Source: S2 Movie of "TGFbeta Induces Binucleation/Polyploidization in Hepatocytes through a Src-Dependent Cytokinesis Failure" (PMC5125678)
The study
The authors ask which soluble factors influence the number of nuclei and the DNA content of hepatocytes, using mouse hepatocyte lines in culture and growing mice.

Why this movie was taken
It follows a single hepatocyte, mononucleated at the start, in a culture treated with the cytokine TGFbeta1 (10 ng/ml is the dose given for treatments); a separate movie shows an untreated cell. The cells are probably MMH/E14, a non-tumorigenic line from fetal mouse liver, as in the related figure; the movie caption does not name the line. Cells were seeded on collagen I-coated glass-bottom dishes and moved to the microscope after 48 h, at 37°C and 5% CO2. Single panel, differential interference contrast, 40X objective, no fluorescent marker. Images were taken every 8 min in 24 h recordings; the clock printed in this clip runs from 0 to 312 min. The file has more frames than 8 min steps, so some may be repeated or blended. No scale bar is given.

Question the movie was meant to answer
How does a single TGFbeta1-treated hepatocyte go through mitosis, and what is the outcome?

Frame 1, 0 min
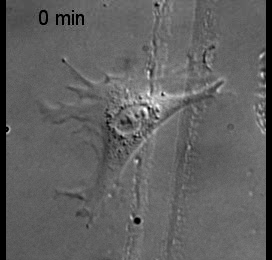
The cell being followed is a hepatocyte in interphase, flat and well anchored to collagen I. Its one oval nucleus still has a distinct envelope outline and dark internal bodies, most likely nucleoli, so the chromosomes have not visibly condensed; interphase stage and DNA content cannot be read from DIC. Granules and vesicles, probably mitochondria, lysosomes and lipid droplets, crowd around the nucleus, while the periphery is thin. A long, thick process on one side and several slender branching ones on the other, with a smooth concave edge between them, suggest an actomyosin-tensioned edge strung between adhesion sites. This non-epithelial shape, with no neighbour in close contact, fits TGFbeta1, which in other hepatocyte cultures acts through SMADs to slow proliferation and loosen epithelial character; sparse plating could also explain it.

Normally such a cell would round up, dissolve its nuclear envelope, segregate its chromosomes on a bipolar spindle, and then use a RhoA-driven actomyosin ring to cleave into two mononucleated daughters. Liver hepatocytes often fail this last step and become binucleated or, if the chromosomes end up in one nucleus, mononucleated with doubled DNA. The experiment asks which route this cell takes under TGFbeta1.

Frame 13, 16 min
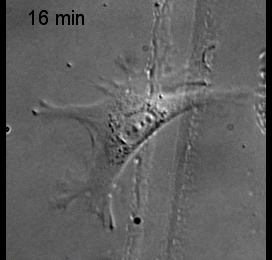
The hepatocyte is still in interphase and is exploring its surroundings rather than rounding for mitosis. On the side of the long process, the blunt arm has become a thinner, longer extension reaching toward what is probably a neighbouring cell, and a separate slender spike lies beside it. On the opposite side, several fine branches have given way to one broad arm, while the uppermost filament has withdrawn, leaving a small bead near its former tip, perhaps on a retraction fibre. Such turnover within minutes probably reflects Rac- and Cdc42-driven actin assembly at new adhesions and myosin-driven retraction at old ones. TGFbeta1 can promote this motility, but one cell cannot show that it did here.

The nucleus has shifted toward the smooth concave edge and looks narrower along it, perhaps squeezed by actomyosin tension. Its dark bodies now form a row; their persistence supports their being nucleoli and argues against late prophase, although a small focus change could affect how they look.

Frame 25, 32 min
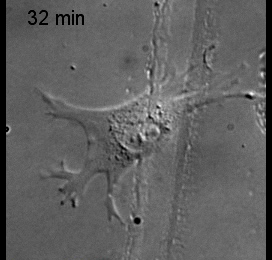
The hepatocyte has remodelled its adhesive edges and shifted its body, but has not visibly entered mitosis. By 24 min it had withdrawn the fine spikes on one flank, and that margin is now a smooth concave arc. On the opposite flank, the taut edge beside the nucleus then gave way, and by 32 min a faint, thin margin bulges past its old position. The cell has probably released tension there and pushed out a lamella, reversing which side is contracting. Deep scallops between the trailing arms fit myosin-driven retraction between persistent adhesions, while fine ruffles fan out beside the long process. Early loosening before mitotic rounding is possible, but ordinary migration explains this equally well.

Part of the nuclear outline and some dark bodies persist, so envelope breakdown is not evident. A larger round body now lies at one nuclear end: perhaps a nucleolus, an overlying vesicle or a nuclear lobe. DIC cannot tell these apart, and it is not evidence of a second nucleus.

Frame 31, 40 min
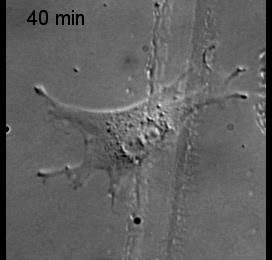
The hepatocyte is pulling in its long processes while a few anchored tips hold, even though the faint sheet beside the nucleus keeps creeping outward toward the substrate ridge. The long process, already knob-tipped at 32 min, draws back a little further from what is probably the neighbour. Beside it, the faint ruffled fan has collapsed, leaving another knob-tipped projection. On the opposite side, one of the paired prongs has faded and the other has swollen at its tip. The branched arm has lost most of its twigs, leaving one straight, beaded strand, and the forked arm has shortened. The knobs are probably cytoplasm and membrane gathered at remaining adhesions as actomyosin contracts.

In other adherent cells, adhesions weaken in late G2 and RhoA-driven contraction then rounds the cell, so this may be the first step toward mitosis. The body is still flat, however, one flank is still spreading, and ordinary retraction is possible. The nuclear outline looks less complete, but part of it and some dark bodies remain, so prophase or envelope breakdown cannot be claimed.

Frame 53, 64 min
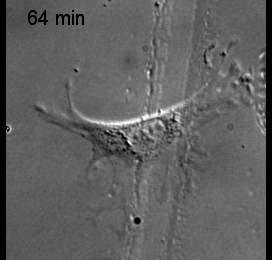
The hepatocyte is reorganising its adhesions rather than rounding up: it gives up ground on one flank while spreading on two other fronts. The beaded arm shortens to a knob, flattens, and by 64 min has been pulled into the body, leaving faint strands that are probably retraction fibres. Above it, the thick process withdraws by 48 min and is replaced by slender prongs, which resolve into one long, tapered arm and a separate spike. Toward the probable neighbour, a broad, ruffled lamella replaces the narrow projections, mostly between 56 and 64 min. On the flank opposite the smooth arc, a much thinner sheet advances past the nucleus and by 64 min shows fine ribs beyond the substrate ridge. Rac-driven actin assembly probably pushes both fronts. The smooth edge now runs as a steep, continuous arc close against the nucleus, consistent with an actomyosin cable under tension.

The nucleus again has a clear oval outline with several dark bodies, so its incomplete outline at 40 min was probably focus or overlying granules. This renewed spreading weakens the idea that the earlier retraction began mitotic rounding; the cell still looks interphase.

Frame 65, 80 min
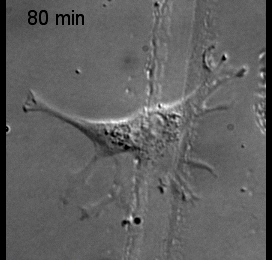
The hepatocyte has drawn in thin cytoplasm around most of its margin, leaving narrow, anchored processes. By 72 min it has lost the ruffled lamella facing its probable neighbour, and knob-tipped prongs remain there. Below the body, thin sheets give way to separate prongs and faint strands. The slender spike shortens and is gone by 80 min, while the adjacent arm becomes a single taut strut with a splayed tip, probably still gripping collagen. Actomyosin contraction between surviving adhesions probably drives this.

The spreading at 64 min was therefore brief, and its collapse makes early pre-mitotic retraction more plausible again, although the 40 min episode reversed and this one could too. Between 72 and 80 min, the smooth arc bulges outward over the nuclear region, suggesting locally eased tension or a thickening cell body. The nuclear outline is now hard to trace among granules. Prophase could cause that, but so could focus or the substrate ridge showing through, and I see no condensed chromosomes.

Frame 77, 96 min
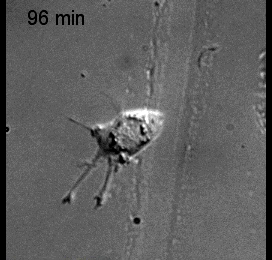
The hepatocyte has abruptly given up its flat shape and is probably rounding for mitosis. At 88 min it was still spread, but its processes had narrowed to knobbed tips and a taut concave edge had formed on the side facing its probable neighbour. By 96 min the body has pulled away from that side entirely and become compact, with strong DIC edge contrast showing that it is thicker. Two knob-tipped tethers and a thin strand, probably retraction fibres or remnant processes, still hold it to the collagen. In other cells, Cdk1 activity loosens adhesions while RhoA-driven cortical tension rounds the body, clearing space for a spindle.

Dark granules now ring a mottled central zone, which could be a late prophase nucleus or a prometaphase region from which organelles are excluded. I cannot see a metaphase plate or confirm envelope breakdown. Contraction under stress is possible, but there is no obvious blebbing or fragmentation. This supports reading the 80 min retraction as pre-mitotic.

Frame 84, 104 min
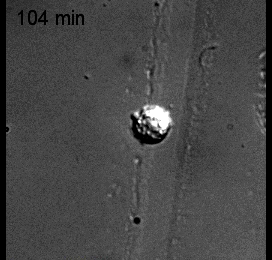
The hepatocyte has finished rounding within a single 8 min interval, going from an angular body on tethers to an almost spherical cell. Strong DIC relief across it shows how steeply its surface now rises. Both knob-tipped processes and the thin strand are gone, with no remnant resolved where their tips were, so the cell has probably taken in most of their membrane and cytoplasm; retraction fibres too fine for DIC could remain. A small bump on the margin may be the stump of a process. The body has also moved away from those tethers, so they probably released while adhesions under the opposite flank held and the cortex recoiled toward them.

RhoA-driven cortical tension and osmotic pressure probably hold this shape, which in other cells gives the spindle room to assemble. The knobbly surface may reflect packed organelles, membrane folds or tiny blebs. Saturated contrast hides the chromosomes, so prometaphase is likely but unproven, and detachment or early death remains possible.

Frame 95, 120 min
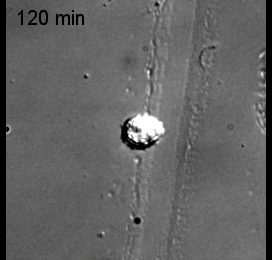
The hepatocyte stays rounded and has probably been holding a mitotic shape for at least 16 min, with no cleavage furrow yet. By 112 min it has shifted by roughly a quarter of its diameter, further from its probable neighbour, then almost stops. Such a short, arrested slide suggests that cortical tension pulled it toward remaining adhesions or retraction fibres, and makes free drifting after detachment less likely. The marginal bump, still present at 112 min, is no longer distinct at 120 min, consistent with a process stump being drawn into the cortex.

Between 112 and 120 min the cell changes from nearly round to slightly oval. A spindle lengthening in anaphase could do this, but so could uneven cortical tension or adhesion, and the elongation is small. The margin remains knobbly, perhaps with tiny blebs, without the large blebs or fragmentation expected of advanced apoptosis. Saturated contrast still hides the chromosomes, so prometaphase, metaphase and early anaphase cannot be separated.

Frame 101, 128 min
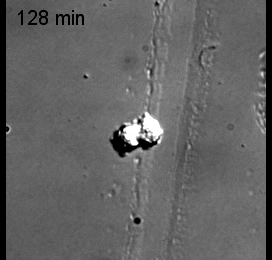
The hepatocyte has begun cytokinesis: between 120 and 128 min the single rounded body becomes two lobes of roughly similar size, separated by a deep cleft running across its long axis. In other animal cells, the anaphase spindle activates RhoA at the equator through centralspindlin and Ect2, and an actomyosin ring then draws the membrane inward; that is probably what is happening here. The cell has also lengthened by about a quarter, mainly as one lobe pushes outward, consistent with anaphase elongation. Its margin is more angular and knobbly, with small bumps at the outer ends and by the cleft, probably cortical blebs that relieve pressure as the ring squeezes the cytoplasm.

This strongly supports mitosis over detachment or death, and makes the slight oval at 120 min more likely to have been early anaphase. The chromosomes remain hidden, so their segregation is inferred. The lobes are still joined, and the furrow could yet regress to leave a binucleated cell.

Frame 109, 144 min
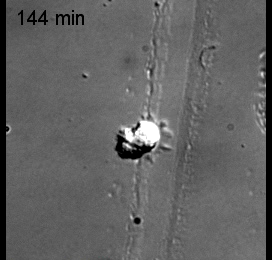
The hepatocyte's cleavage has become unstable: its two lobes turn markedly unequal, then draw back together, so the furrow may be regressing. At 136 min one lobe is large, smooth and round, the other smaller and knobbly, and a wedge-shaped protrusion juts out between them; the long axis has also swung round. In other cells, unbalanced cortical tension at the poles can push cytoplasm from lobe to lobe and displace the contractile ring, and that may be happening here, although a large bleb or one lobe riding up over the other could look similar.

By 144 min the cell is a more compact body, with a notch on one side and no clear cleft across it. Short, flat protrusions now fan onto the collagen on the side facing its probable neighbour, the first respreading since rounding. This suggests mitotic exit, with Cdk1 activity falling and Rac-driven adhesion resuming. Saturated contrast leaves two pressed-together daughters possible, so binucleation is not yet shown.

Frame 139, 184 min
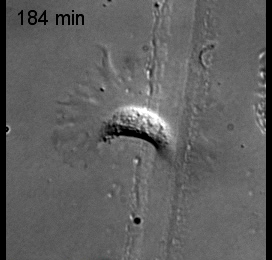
The hepatocyte leaves mitosis and respreads as what appears to be one cell, so its furrow has most likely regressed and cytokinesis has failed. At 152 min a dark cleft still partly divides the body while ruffles spread around much of it. By 160 to 168 min the body is a granular dome with only a ragged indentation on one flank, and by 184 min it is a continuous crescent with no boundary across it. In other cells, a furrow can regress when its ring or midbody loses its anchorage to the membrane. TGFbeta1's role cannot be judged from one cell.

Thin lamellae now grip the collagen at both ends, probably through Rac-driven actin assembly. Between them, the indented flank smooths into a concave arc, probably under actomyosin tension. A speck reached by one lamella moves toward the cell body between 176 and 184 min, consistent with retrograde actin flow.

The nuclei remain hidden, so two nuclei or one with doubled DNA are both possible.

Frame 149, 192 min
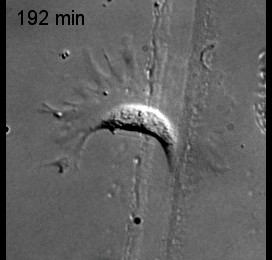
The hepatocyte keeps respreading as one cell, sending broad lamellae outward at both ends while its thick body flattens into a longer, thinner crescent. At one end the sheet reaches further and is pleated by radial ridges, probably actin bundles or ruffles, with thicker folded tips at its edge. At the other, a very thin sheet with a faint scalloped front advances beyond the substrate ridge. Rac-driven actin assembly probably pushes both fronts. The speck on the first lamella again moves toward the body, further supporting retrograde actin flow coupled to surface material.

Between these ends, the ragged corner becomes a thin arched margin and the concave edge widens into a smooth arch, consistent with actomyosin tension strung between new adhesions. In other cells, opposed traction can complete a weak division, but here the middle stays thick and no boundary appears, so this supports failed cytokinesis. Granules and steep relief still hide the nuclei.

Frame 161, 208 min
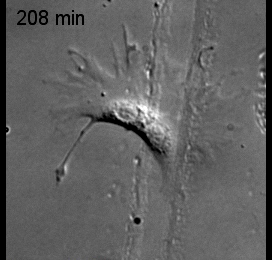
The hepatocyte is flattening enough after mitosis for its interior to show, and it now probably contains two nuclei. An oval outline is faintly visible at 200 min in the half of the body nearer the tethered end, and by 208 min it is a clear rim enclosing darker bodies, as expected of a re-formed envelope with nucleoli. A second rounded, mottled zone lies toward the opposite end, but its rim is incomplete. Dark, granular relief between them could be organelles gathered between two nuclei. It could also be a remnant boundary, so incomplete separation of two daughters is not excluded, although I see no gap through the body. If both zones are nuclei, chromosomes were segregated before cytokinesis failed, favouring binucleation over one nucleus with doubled DNA.

Meanwhile, the ridged lamella and the sheet beyond the substrate ridge spread further. Between 200 and 208 min the web-like foot collapses into one taut, knob-tipped tether, probably through actomyosin contraction against a surviving adhesion.

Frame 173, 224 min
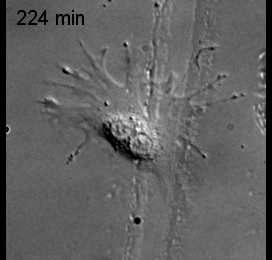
The hepatocyte now looks binucleated: by 216 min the mottled zone of the earlier note has a complete round rim, and by 224 min two similar-sized nuclei lie side by side, each containing dark bodies that are probably re-formed nucleoli. They share one granular mass, with no visible membrane between them, which strengthens failed cytokinesis after chromosome segregation and weakens the remnant-boundary reading. DNA content cannot be measured here.

The nuclei have drawn closer by roughly a third as the crescent compacts into an oval. In other cells, dynein pulling on microtubules gathers nuclei around the centrosomes, but compaction of the body could be enough. The concave edge straightens by 216 min and then bulges outward by 224 min, while the tether thins and shortens, so tension along that arc has probably eased. Both lamellae meanwhile retract between anchored points, leaving scallops and bead-tipped spikes, probably through actomyosin contraction, so early respreading has given way to ordinary interphase-like edge turnover.

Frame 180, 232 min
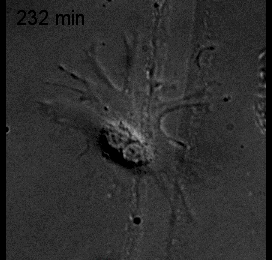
The hepatocyte keeps its two nuclei together while it remodels its edges, which strengthens the binucleate reading. Both nuclei move with the thick body by about half a nuclear width, toward the side where the margin had bulged, and stay side by side. The rounder one now shows a rim around one prominent dark body, perhaps nucleoli that have fused, though focus could change this too. No boundary appears between them.

The lamella across the substrate ridge is now split by a deep, smooth arc between two anchored prongs. This is probably actomyosin pulling in unattached membrane, and a bead beyond one shortened prong may be a remnant left at its old adhesion. Below this arc, the cell extends a faint ruffled fan and long, thin prongs, probably through new actin assembly. On the opposite flank, the tether has thinned to a faint, slack curve, so its tension has probably gone. Dimmer illumination makes thin margins less certain.

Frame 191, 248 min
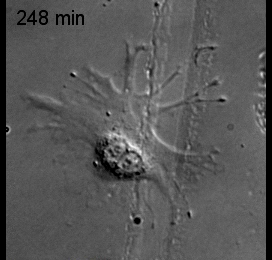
The hepatocyte now has two distinct nuclei pressed against each other in one granular body, the clearest evidence yet that this mitosis ended in binucleation. By 240 min both have nearly complete rims, and by 248 min they meet along a narrow, straight interface while still sharing one thick body. Each holds several dark bodies, so the single prominent one at 232 min was probably focus or relief rather than nucleolar fusion. A thin membrane between them cannot be strictly excluded by DIC, but the pair keeps moving together toward the flank that lost its tether.

The margin keeps turning over. The smooth arc near the nuclei deepens, and thin sheet is drawn into knob-tipped prongs and scallops, probably by actomyosin. Meanwhile a tapered extension reaches outward between 240 and 248 min, and the ruffled fan becomes finely ridged, consistent with local actin assembly. The shortened prong again reaches the bead's former position, so that bead may have been a still-attached tip rather than a remnant.

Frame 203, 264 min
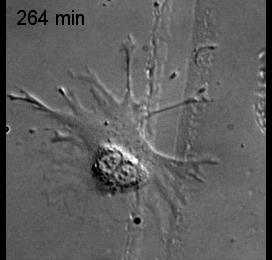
The binucleated hepatocyte moves its two nuclei as a unit, which further supports the view that they share one cytoplasm. They shift about half a nuclear width toward the flank that lost its tether, side by side, each still holding several dark bodies. The second rim blurs at 256 min, but the interface is distinct again by 264 min, so that was probably focus or overlying granules. The speck that the first lamella picked up during respreading rides almost as far in the same direction. It came from outside the cell, so it is more likely a particle held by the lamella than a cell granule, and either retrograde actin flow or bulk movement of the cell could carry it. Faint wavy contours beyond that flank may be a very thin lamella spreading there.

On the opposite side the cell is letting go. By 256 min one prong has withdrawn across the ridge, leaving an isolated fragment, probably torn off at a strong adhesion, and by 264 min its neighbours have shortened and the beaded tip below has gone. Meanwhile the tapered extension lengthens into a forked, taut strut. Actomyosin probably pulls the body away from weakening adhesions, though lasting migration is not established.

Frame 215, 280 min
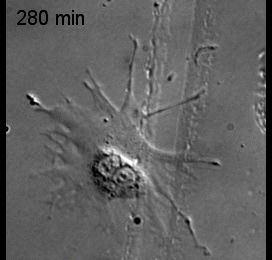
The binucleated hepatocyte is shifting its spreading toward the flank that lost its tether, while its other edges condense into taut processes. On that flank, the faint contours seen at 264 min resolve by 272 min into separate ribs, and by 280 min into a thin, branching fringe with pointed tips. This supports the earlier guess of a thin lamella there, probably built by Rac-driven actin assembly with bundled filaments in its ribs.

The forked strut still holds at 272 min, then recoils by 280 min to a thick knob, and the neighbouring prong is largely absorbed into the sheet. On the opposite side, the ridged fan has sent out a long process by 272 min, which then narrows into a kinked, beaded strand, as if its surrounding sheet had been withdrawn.

The nuclei stay pressed together and move only about a fifth of their width, far less than in the previous interval, and not clearly toward the new fringe. The particle carried on the lamella has also nearly stopped, so both the inward pull on that sheet and the displacement of the cell body have probably eased. Binucleation has now persisted through nearly an hour of edge remodelling.

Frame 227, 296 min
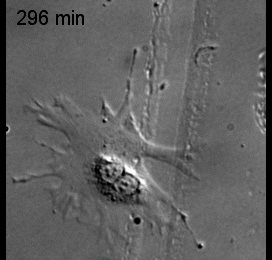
The binucleated hepatocyte continues to shift its spreading toward the flank that lost its tether, while it dismantles processes on the far side. A strut across the substrate ridge shortens by more than half by 288 min and is absorbed by 296 min, leaving a smooth arc between the remaining arms. The next prong also loses its knobbed tip, and the beaded strand becomes straighter, shorter and bead-ended, all consistent with actomyosin pulling against weakening adhesions. Meanwhile one rib on the tether-loss flank becomes a bead-tipped process by 288 min and reaches further by 296 min. The thick knob from the recoiled strut opens into a ribbed fan, so that recoil was temporary, and renewed actin assembly probably drives both.

The nuclei move together by about a third of their width toward the beaded strand, not toward the new fringe, so their position does not simply follow the spreading. Both now have clear rims, several probable nucleoli and a close interface in one granular body, so binucleation persists.

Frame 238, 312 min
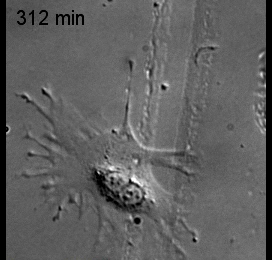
The hepatocyte ends the clip binucleated, with no sign of late division. The two nuclei shift together by about half a nuclear width, continuing away from the base of the long upright process and bringing their total displacement since 224 min to roughly two nuclear widths. The cell body has therefore moved steadily with both nuclei, as one migrating cell would. They stay in close contact within one granular body, and their probable nucleoli persist although one rim blurs. Side-by-side nuclei have now lasted nearly 90 min, so the regressed furrow most likely left a lasting failure of cytokinesis. DIC cannot give DNA content, and one cell cannot show that TGFbeta1 caused this.

The edges keep turning over. By 304 min a short spike beside the long upright process has been drawn in along with the sheet at its base, and the bead-tipped process on the tether-loss flank has shortened. By 312 min that flank and the neighbouring fan have resolved into several knob-tipped prongs, some reaching further out. The edge beyond the nuclei bows into a concave arc as the strand there thins and shortens. Actin-driven extension and actomyosin retraction probably alternate here, as in an interphase cell.

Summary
A flat, mononucleated hepatocyte entered mitosis, began to cleave, lost its furrow and respread with two nuclei. In interphase (0 to 80 min) it repeatedly extended and withdrew processes, probably through alternating actin assembly and actomyosin contraction. Long processes withdrew at 40 min, but thin sheets then spread on two fronts by 64 min; the retraction at 80 min led to rounding between 88 and 104 min, probably driven by RhoA-dependent cortical tension after adhesions weakened. The cell stayed round until about 120 min, with its chromosomes hidden by strong DIC relief. A deep cleft formed by 128 min, but the lobes became unequal at 136 min and drew back together by 144 min, as thin protrusions regripped the collagen. A cleft remained at 152 min, and a continuous crescent had formed by 184 min. As the cell flattened, a second nucleus became probable at 208 min and two were apparent by 224 min. They stayed side by side in one granular body until 312 min, moving together by about two nuclear widths while the edges kept turning over.

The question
The movie answers the outcome fairly clearly: this hepatocyte rounded, furrowed, failed cytokinesis and became binucleated. The main evidence is one nucleus at 0 min, the cleft at 128 min, its loss from 136 to 184 min, and paired nuclei from 224 to 312 min, especially at 248 min. The untreated cell in the companion movie also shows a cleft about 24 min after it is first seen rounded, but its lobes then flatten as two bodies with a boundary between them and later show one nucleus each. The treated cell therefore reached furrowing at a similar pace (24 to 32 min) and diverged afterwards. Human hepatocyte organoids that become binucleated likewise furrow with normal timing and then regress (PMC11090133).

The mitotic mechanism is answered only partly. Saturated relief hides the chromosomes and spindle, so segregation before failure is inferred from the two similar-sized nuclei. DIC cannot measure DNA content or strictly exclude a thin membrane: even the untreated daughters' boundary was hard to see for a while after they flattened, although it later became plain. Later abscission lies beyond the clip. One treated and one untreated cell cannot show that TGFbeta1 caused the failure; that needs counts of divisions in both conditions.

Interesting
1. The lobes became unequal and a wedge protruded between them (136 min) before the furrow was lost; the untreated cell showed no such wedge. Unbalanced polar cortical tension may have destabilised the ring, although a bleb or overlapping lobes could look similar, and loss of membrane anchorage at the midbody, as found in the human organoids, is an alternative. Confidence is moderate to low. Imaging myosin II, anillin and membrane, with local myosin inhibition at one pole, would test it.

2. Protrusions regripped collagen mainly on one side at 144 min, before the cleft had disappeared. This was about 16 min after the cleft was first seen, much as in the untreated cell, where a spreading sheet is clear about 16 min after its cleft. Respreading was therefore not obviously premature; what differs is that here it began while the furrow was failing. Whether one-sided adhesion hinders cleavage is a guess. Micropatterned collagen, or integrin or Rac manipulation after anaphase onset, could test it.

3. The nuclei drew together between 208 and 224 min and then moved as a pair, steadily in nearly one direction and not always with the spreading edge. A speck lying on the substrate was picked up by a lamella at 168 to 176 min and carried inward, so retrograde actin flow may accompany this movement. Pairing is clear; dynein-dependent gathering around centrosomes is a guess, and body compaction could explain the initial approach. Imaging centrosomes and microtubules while acutely inhibiting dynein would test it.

